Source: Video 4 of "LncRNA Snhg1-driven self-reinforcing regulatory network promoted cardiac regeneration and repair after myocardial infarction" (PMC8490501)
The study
The authors raise or lower Snhg1 in mouse cardiomyocytes, in culture and in the heart, and test what this does to the cell cycle, cell division and repair after myocardial infarction. They also test whether a c-Myc-binding sequence in the Snhg1 promoter matters.

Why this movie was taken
It belongs to a set of three time-lapse recordings comparing adenoviral vectors: Snhg1 with the normal promoter sequence, Snhg1 with the c-Myc-binding sequence mutated, and a negative control (Adv-NC). This file is matched to Adv-NC by its number in the text; no label in the frames confirms it. The cells are primary ventricular cardiomyocytes from 7-day-old mice, live in culture. Red is TMRE, a fluorescent dye that labels mitochondria; there is no separate nuclear marker. Single panel, no printed clock or scale bar; frame interval and scale are not stated in the main text.

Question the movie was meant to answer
What do cardiomyocytes given the control virus do over time, and does any nucleus or cell divide?

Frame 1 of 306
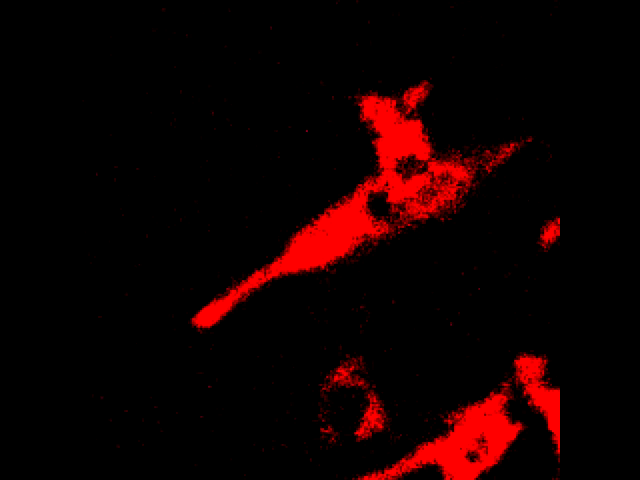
These are ventricular cardiomyocytes from 7-day-old mice, an age when most mouse heart muscle cells are known to be leaving the cell cycle, many after a last round of nuclear division without cytokinesis that leaves them binucleate. Their contraction depends on oxidative ATP production, so mitochondria pack the cytoplasm. TMRE accumulates in these according to membrane potential and stays out of the nucleus, so nuclei can be inferred only as dark gaps. The control virus should add no Snhg1, so this culture tests how much division occurs at baseline.

At the start, the cells are spread, attached and energized. The central myocyte, or a pair of overlapping cells, sends out one long process and several shorter arms, and TMRE fills most of it, too saturated to resolve single mitochondria. Its two dark gaps could be the nuclei of a binucleate cell, nuclei of two touching cells, or, since they are small, vacuoles or thin spots. A weaker-stained neighbour carries a broken ring of mitochondria around a large dark centre, probably its nucleus; it may be a non-myocyte or a cell with fewer or less polarized mitochondria. No cell is rounded up with a cleavage furrow, so nothing here indicates division yet.

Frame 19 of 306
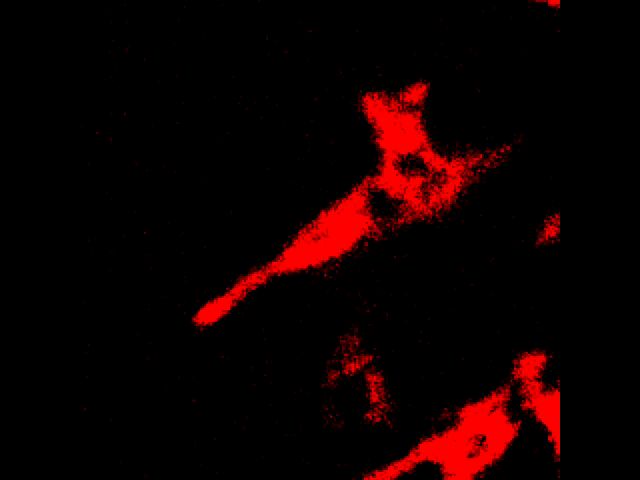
The central myocyte, or pair of cells, stays anchored and energized: its long process and arms keep their positions, and TMRE remains strong in most of its mitochondria. Both dark gaps persist in place, so they are stable regions without mitochondria rather than noise. That fits nuclei, though lasting vacuoles or thin spots remain possible. The mitochondria-rich cytoplasm along the open side of the lower gap has thinned, leaving the two halves joined mainly along the opposite edge. This is not a cleavage furrow, because the cell neither rounds up nor constricts; a boundary between two overlapping cells is plausible. The slight overall loss of signal could be bleaching, focus or a small fall in membrane potential.

The weakly stained neighbour is more active. Its mitochondrial ring has become patchier and extends toward the central cell while the myocytes hold still, so the cell is probably crawling or rearranging its organelles. This mobility slightly favours a non-myocyte. No nucleus or cell visibly divides.

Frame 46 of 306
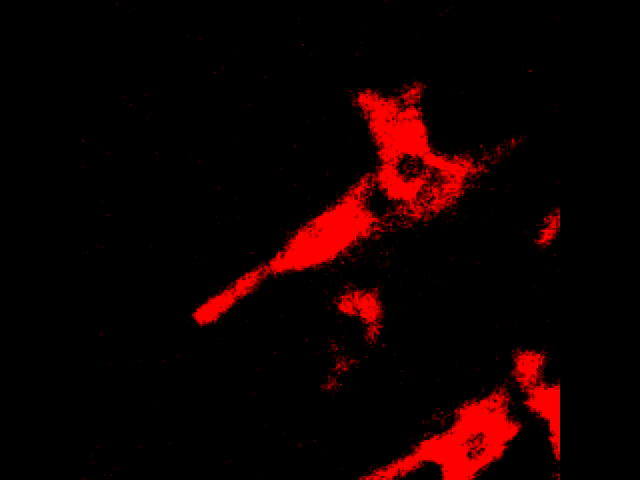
The weakly stained neighbour reorganizes, while the myocytes hold their shape. Its mitochondria first shift gradually toward the central cell, still bordering the large dark centre. Late in the interval they gather quickly into a compact, brighter cluster on that side, leaving a faint patch behind and opening the ring. The cell is probably crawling, with its mitochondria redistributed toward the front as the rear thins or retracts. Packing or greater thickness could account for the brighter TMRE without a rise in membrane potential. Early rounding for mitosis is an alternative, but two unequal mitochondrial groups are not evidence of division: no outline, furrow or separated nuclei can be seen.

The central myocyte, or pair, keeps its arms and both dark gaps, and the partly depleted junction neither deepens nor pinches. Its strong TMRE signal shows that the earlier slight dimming was fluctuation rather than progressive bleaching or depolarization. The myocytes therefore remain energized, anchored and visibly undivided.

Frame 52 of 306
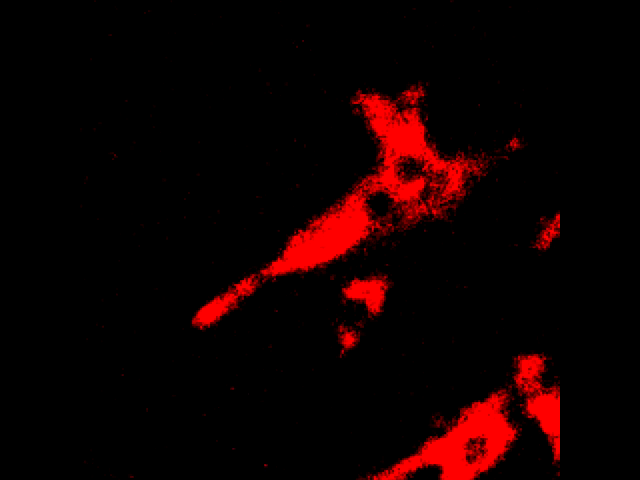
The weakly stained neighbour is drawing itself together. Its rear mitochondria, a faint patch before, condense into a small bright group and move up toward the front cluster, which tightens into a crescent and advances only slightly. The rear is therefore catching up rather than being left behind, and the two groups now flank a smaller dark centre, probably the nucleus. This fits a crawling cell whose rear has released and contracted, usually through actomyosin. The brighter TMRE probably reflects mitochondria packing into a thicker cell body, although higher membrane potential could contribute. Rounding before mitosis would also compact the cell, so that remains possible. The groups are converging, however, not separating as daughters would.

In the central myocyte, or pair, the lower gap looks rounder and more sharply bordered, which favours a nucleus or vacuole over a boundary between two cells. Mitochondrial signal thins along the slender side arm, leaving a spot at its tip, but the cell stays anchored, energized and undivided.

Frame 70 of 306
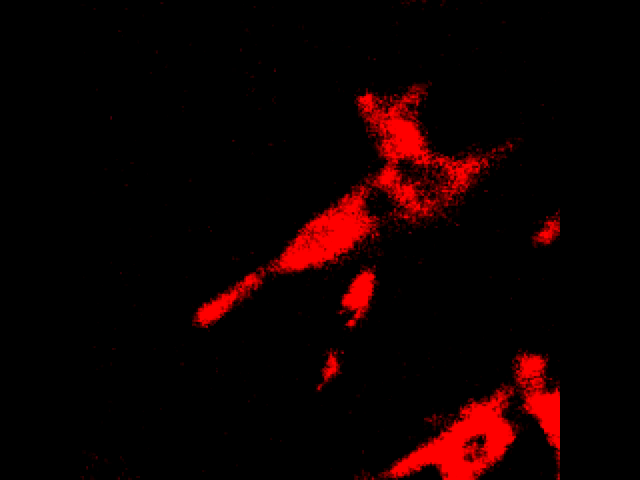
The weakly stained neighbour is now stretching out, reversing its earlier convergence. Its front mitochondria first pack from a crescent into a wedge, then narrow into a spindle that stays almost in place beside the central myocyte. The smaller rear group lingers, briefly with a few mitochondria between the two, then travels away with increasing speed. A thin thread points ahead of it in the direction of travel, probably a new leading process, so the former rear is becoming the front.

Compaction followed by separation makes division of this cell, perhaps a non-myocyte, more plausible than before. However, the groups are very unequal, and TMRE shows neither chromosomes nor a furrow. A single cell extending in two directions, with its nucleus in the unstained middle, or two cells parting would look similar.

The central myocyte, or pair, stays anchored and undivided, but its TMRE begins to fall late in the interval, by about a fifth in the upper body. Mitochondria thin most over a patch beside the upper gap, at the base of the side arm, which was already faintly dim at the start. This third patch now stands out and blurs the gap's border. Partial depolarization, redistribution of mitochondria, or a change in thickness or focus could explain the fall; the neighbour brightens meanwhile, which argues against bleaching of the whole field.

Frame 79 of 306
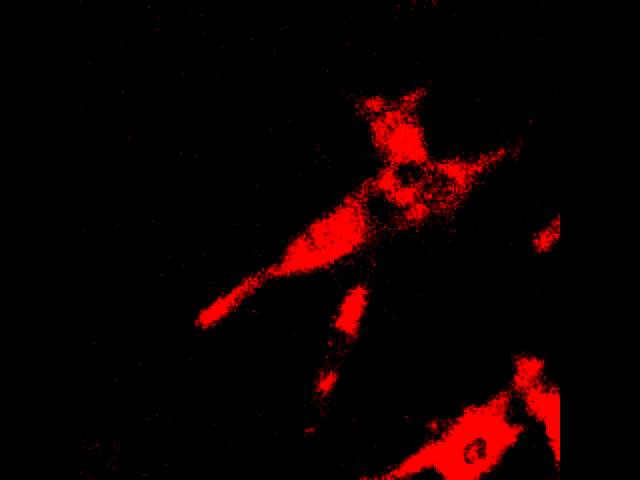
The weakly stained neighbour now behaves more like one elongated, crawling cell than two parting daughters. Its larger mitochondrial group, which had held its place beside the central myocyte, now moves away from it behind the smaller group, so their separation grows only slightly. Sparse mitochondria appear between them, and a faint thread with a spot at its end reaches farther outward. The cell is probably extending a leading process and drawing its body along behind, having reversed direction. Continuous cytoplasm would explain the linking mitochondria, though a lingering bridge between daughters could look similar, so division is less likely but not excluded.

The central myocyte, or pair, stays anchored, but its TMRE does not recover from the recent fall. Mitochondria around its upper gap sharpen that border again, so the local blurring was reversible; the lower overall signal still leaves mild depolarization, thinning or a focus change possible. The third patch stays dim beside the gap. Around the lower gap, a thin link still joins the two halves, without progressive pinching. No myocyte visibly divides.

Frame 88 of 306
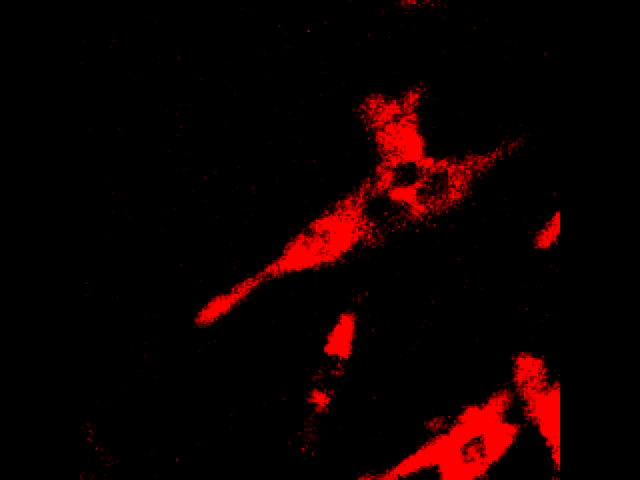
The weakly stained neighbour keeps crawling away from the central myocyte, and its rear now catches up with its front. Both mitochondrial groups advance at a similar pace at first, then the larger rear group surges forward at the end, shortening the gap between them. Sparse mitochondria appear along the edges of that gap, and faint signal trails behind toward the myocyte. This fits a single motile cell with its nucleus in the gap, whose rear adhesions release late so that contraction pulls the body forward. Daughters would more usually part, so division becomes less likely, although TMRE alone cannot rule it out.

The central myocyte, or pair, stays anchored, with both dark gaps in place, while its TMRE slips to roughly a quarter below its level at the start. The third patch, at the base of the side arm, is now dark enough to look like another gap. It may be a vacuole, a thin area or a nucleus that mitochondria covered more fully before, so dark gaps are unreliable for counting nuclei. No myocyte visibly divides.

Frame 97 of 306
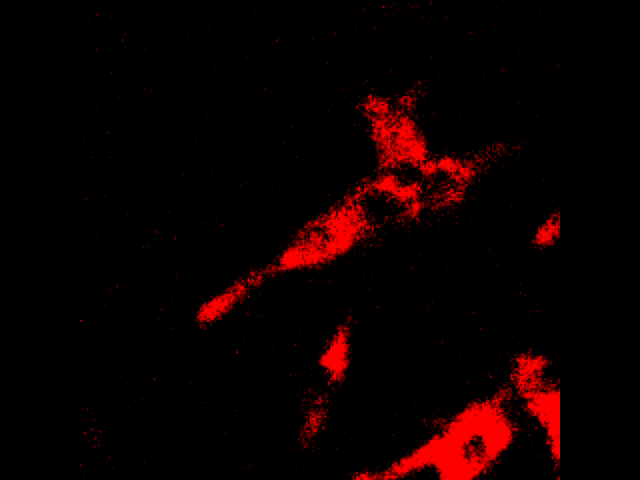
The weakly stained neighbour keeps crawling away from the central myocyte as one linked unit. Both mitochondrial groups advance by similar distances, so the rear is no longer catching up and the spacing between them holds. The rear group tapers at both ends, and a small mitochondrial cluster briefly appears in the gap before being lost from view. Mitochondria probably pass around a nucleus through continuous cytoplasm, which favours a single motile cell, though a bridge between two cells could look similar. At the end the front group loosens into a faint streak; its mitochondria may be spreading into the leading process, or this part of the cell may have left focus.

The central myocyte, or pair, keeps its arms and all three dark patches, but mitochondria around them rearrange: a clear ring around the upper patch forms, then breaks up. Its signal becomes grainier at the end as background speckle rises, so a focus or detection change is as likely as mild depolarization. No cell visibly divides.

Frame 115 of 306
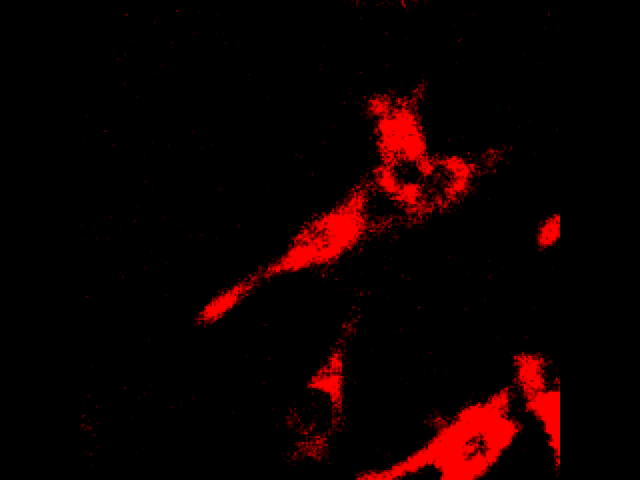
The weakly stained neighbour now looks most like one cell spread around a single nucleus. Its front mitochondria, which had loosened into a streak, fan out into an arc around a widening dark centre, and by the end a thin strand runs along one side of that centre, joining the front and rear groups. This partial ring recalls the cell at the start and weakens the two-daughter reading, though TMRE cannot show the nucleus directly.

The cell's advance has slowed. While its bright rear group creeps forward and becomes wedge-shaped, sparse mitochondria extend back toward the central myocyte in a lengthening trail. They probably enter a thin tail still attached behind, or a new process, perhaps carried along microtubules.

The central myocyte, or pair, loses its graininess and regains some TMRE, yet remains about three-tenths dimmer than at the start. The brief dip was therefore reversible, while a modest lasting fall in membrane potential or mitochondrial density remains possible. Mitochondria now border the upper gap and the third patch as adjacent rings. These could surround two nuclei or vacuoles, but the patches did not arise by a visible split, and no cell divides.

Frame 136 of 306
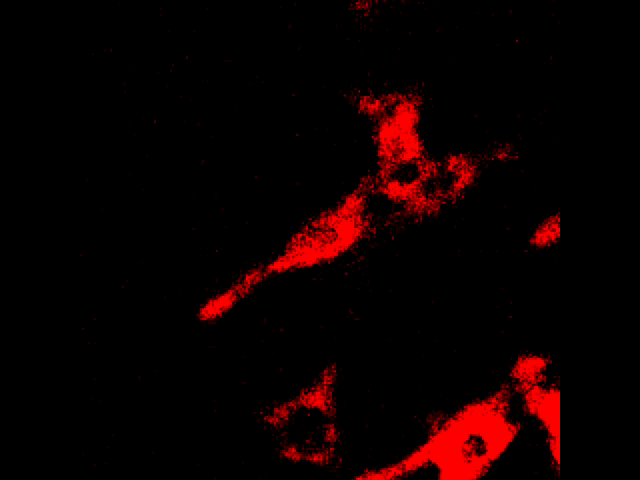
The weakly stained neighbour has spread back into one compact cell, with mitochondria encircling a single large dark centre, probably its nucleus. Its bright rear wedge shrinks first, then mitochondria appear along the flank and the two former groups join into a patchy ring. This makes the two-daughter reading unlikely and supports a single motile cell, although TMRE cannot show the nucleus itself. The trail toward the central myocyte fades and shortens, which fits a retracting tail more than a new process. A corner now reaches sideways, perhaps a new protrusion as the cell turns. The wedge's dimming probably reflects mitochondria spreading through thinner cytoplasm, though mild depolarization is possible.

The central myocyte, or pair, stays anchored and energized. Around the lower gap, the link on the open side frays to sparse signal while the opposite strand persists, without constriction. A faint dim area recurs inside the lower body; if it is a nucleus, the lower gap could lie between two cells. No cell divides.

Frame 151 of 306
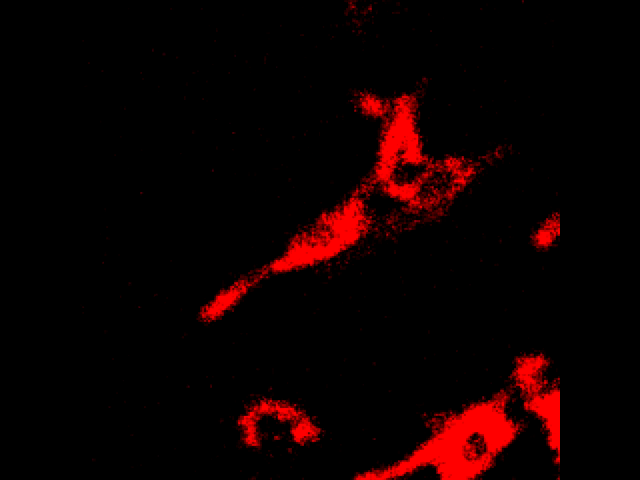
The weakly stained neighbour pulls in its tail and rounds its mitochondria into a tighter ring as it shifts toward the corner it had put out sideways, which supports the idea that this corner was a new leading protrusion. The change is slow at first, while the cell stays angular and its tail still points at the central myocyte. The tail then shrinks to a faint remnant and disappears as the body rounds up and moves. Late release of rear adhesions followed by contraction would give this timing. The ring then opens on one side into a brighter arc, probably because mitochondria pack into thicker cytoplasm around the nucleus. Rounding before mitosis is possible, but one dark centre persists and nothing splits.

The central myocyte, or pair, stays anchored and energized. Mitochondria partly fill the third patch and nearly hide the dim area in the lower body, so neither is a dependable nucleus. No cell visibly divides.

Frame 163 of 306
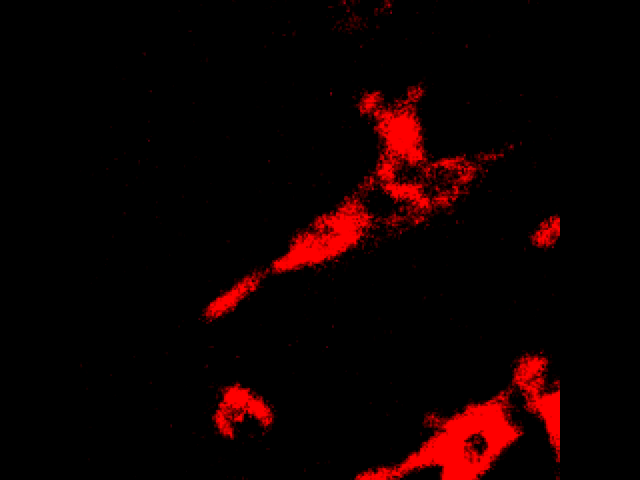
The weakly stained neighbour keeps crawling in the direction of its former sideways corner while compacting further. Its arc of mitochondria shrinks as it travels alongside the central myocyte's long process, toward the tip but not yet level with it. The dense group on its trailing side is drawn in, and the brightest mitochondria end up at the top of the arc, nearest the myocytes. Mitochondria also enter the dark centre from the leading side, leaving a smaller gap open away from the myocytes. They probably pack over and beside an off-centre nucleus as the cell contracts and thickens; denser packing can explain the brighter TMRE. Pre-mitotic rounding remains possible, but the cell is still moving, and no second body or furrow appears.

The central myocyte, or pair, stays anchored and energized. Mitochondria in its upper body again fill both diverging short arms, while those around the upper gap and third patch thin unevenly. This looks like local redistribution, since neither gap splits and no myocyte visibly divides.

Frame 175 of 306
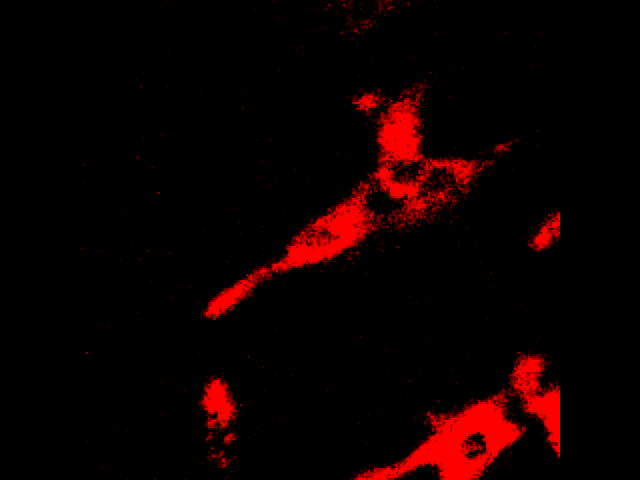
The weakly stained neighbour stops compacting and stretches into an elongated cell, its long axis now pointing away from the central myocyte. Its mitochondrial arc first slips sideways and narrows. The dense group nearest the myocytes then nearly holds its level, while sparse mitochondria spread out from the opposite side, where the arc had been open. The cell is probably extending a new leading process there, with its bulk still at the rear, as in its earlier crawl. The dark centre breaks into small gaps among these mitochondria, so the nucleus can no longer be placed. This return to elongation without splitting weakens the idea of pre-mitotic rounding; the dense body and thin scatter do not resemble two daughters.

The central myocyte, or pair, stays anchored and energized. The dim area in its lower body reappears in the same place, making a nucleus there more credible than I last suggested, though mitochondria may still cover it variably. Mitochondria also fill the neck of the long process, rather than pinching it off. No myocyte visibly divides.

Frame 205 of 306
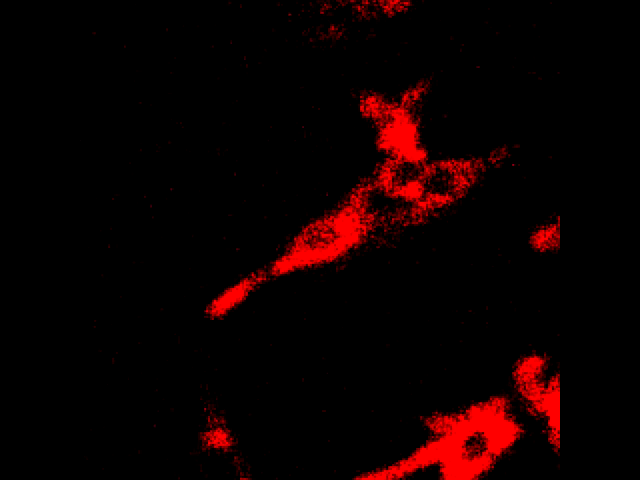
The weakly stained neighbour keeps crawling away from the myocytes until its leading strand reaches the edge of the field, and then its body stalls. Its mitochondria first gather into a slanted spindle that advances steadily, extending thinly into the leading side, which supports the new process suggested earlier. The dense group then shrinks to a small spot that stops moving, with a faint trail toward the myocytes and a thin strand running ahead. Probably a tail remains behind while mitochondria move forward through thin cytoplasm; mild depolarization or focus could add to the dimming. No second body separates, but a division beyond the field would be missed.

The central myocyte, or pair, stays anchored. Mitochondria again outline the upper gap and third patch as adjacent rings, while the dim area in the lower body fills, then returns larger. Such recurrence makes these places more credible as nuclei, and three would favour more than one cell. Signal along both borders of the lower gap thins late, without constriction. The process's neck fluctuates too, so its earlier filling was not lasting. Beyond the upper short arms, another weakly stained cell brightens at the field's edge, probably spreading or crawling into view. No myocyte visibly divides.

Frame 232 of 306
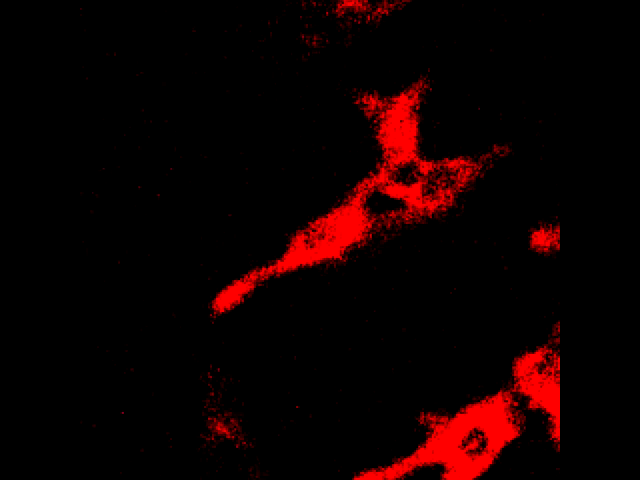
The central myocyte, or pair, stays anchored while its mitochondria gradually redistribute and its TMRE rises by about a seventh, recovering part of its earlier loss. Mitochondria spread across the dim area in the lower body, leaving only small dark flecks, and fill the neck of the long process more continuously, though the tip of the process has crept back slightly. A nucleus in the lower body could be covered by mitochondria, but this filling again makes the dim area unreliable for counting nuclei. The third patch also becomes grainier, while the upper gap remains outlined. Mitochondria strengthen along the lower gap's borders, so the earlier thinning was reversible and no constriction is advancing.

The weakly stained neighbour stays stalled: its remaining spot keeps nearly its place, loosens and fades, and the strand ahead weakens. Its mitochondria probably spread through thin cytoplasm or lose some potential; a focus change is also possible, or this may be only a remaining tail.

The large myocyte nearby keeps one ringed gap with signal inside, probably mitochondria over or beneath its nucleus. No cell visibly divides.

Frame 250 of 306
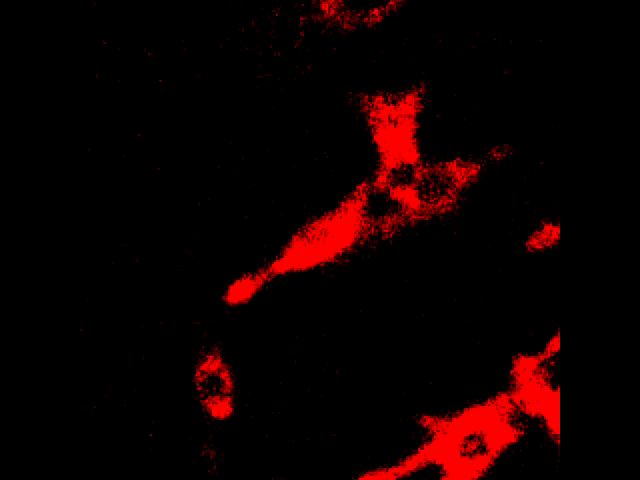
The weakly stained neighbour turns back toward the central myocyte and pulls itself together. Its mitochondria first emerge as a faint, wide ring around a dark centre on the far side of the stalled spot, then gather toward the myocytes. Late in the interval, the ring abruptly shrinks into a bright oval and moves closer, leaving a faint remnant behind. The spot was therefore part of an intact, thinly spread cell rather than just a tail, and its fading was not lasting depolarization. Rear release and contraction probably pack the mitochondria around a single nucleus, as in earlier cycles. Pre-mitotic rounding remains possible, but the bright cap at the trailing end is not a separate daughter.

The central myocyte, or pair, stays energized and undivided. Its long process, which had been creeping back very slowly, shortens abruptly in the same step as the neighbour's collapse, leaving a bulb beyond a thin neck, probably a partly retracted tip with mitochondria bunched inside. Loss of a contact between the two cells, too faint to see here, could release both, but that is a guess and coincidence is possible. Mitochondria also fill the fork between the upper short arms, so the cell remodels its edges while its body stays anchored.

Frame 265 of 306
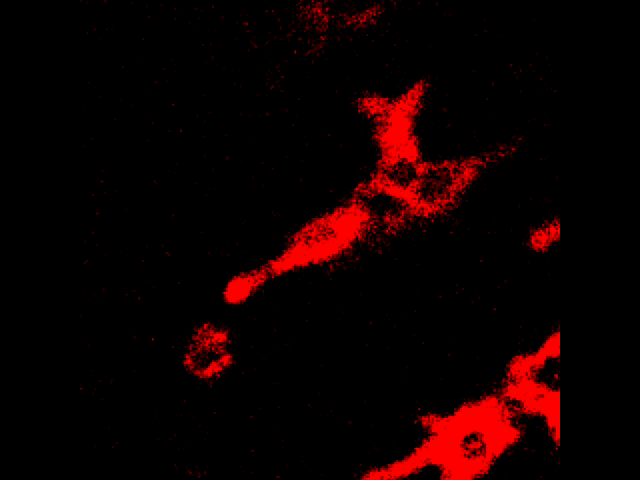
The weakly stained neighbour finishes pulling itself together, then pauses near the tip of the central myocyte's long process. It makes one quick step toward the tip and rounds up; the remnant left behind fades over the following frames, probably as a tail detaches or retracts. The rounded cell then barely moves while its mitochondria rearrange. They first pack into two clumps on the side facing the myocytes, with a cleft between them, then spread into a patchier ring around a dark centre. The cleft could suggest a furrow, but the clumps never part and the far side stays joined, so mitochondria dividing around an off-centre nucleus explain it better. Pre-mitotic rounding is still not excluded.

The central myocyte, or pair, stays anchored and energized, keeping the bulb beyond its thin neck. Mitochondria clear from the fork between the short arms, so its earlier filling was temporary, and they line the slender side arm more continuously. The dim area in the lower body returns, again in place. No cell visibly divides.

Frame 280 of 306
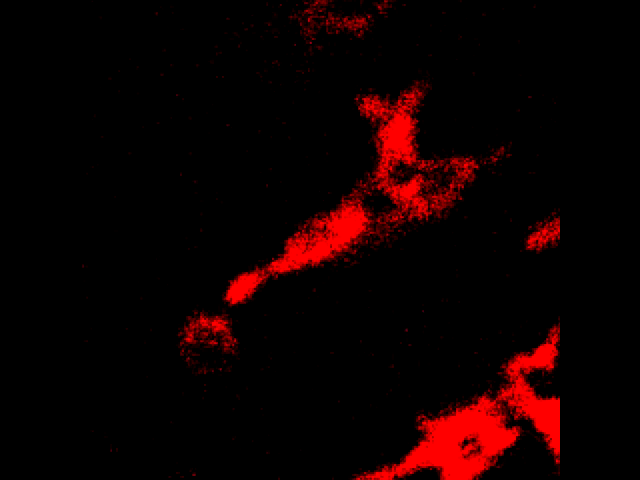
The weakly stained neighbour begins to spread again beside the tip of the central myocyte's long process. Its patchy mitochondrial ring first fills in, then widens and dims, and by the end the mitochondria form a cap facing the myocytes, with only sparse signal on the far side. The cell is probably flattening, so the same mitochondria occupy a thinner, broader layer, with the cap perhaps marking the side of its next advance; mild depolarization could also dim TMRE. The cleft noted earlier disappears without deepening, which weakens both the furrow and pre-mitotic rounding readings.

The central myocyte, or pair, stays anchored and undivided. The bulb on its long process lengthens into a spindle, still joined by a thin neck, so its mitochondria are probably shifting along the process rather than being pinched off. Mitochondria also bunch at the junction of the three dark patches, while those around the third patch and along the slender side arm thin. This uneven change suggests local redistribution more than general loss of membrane potential.

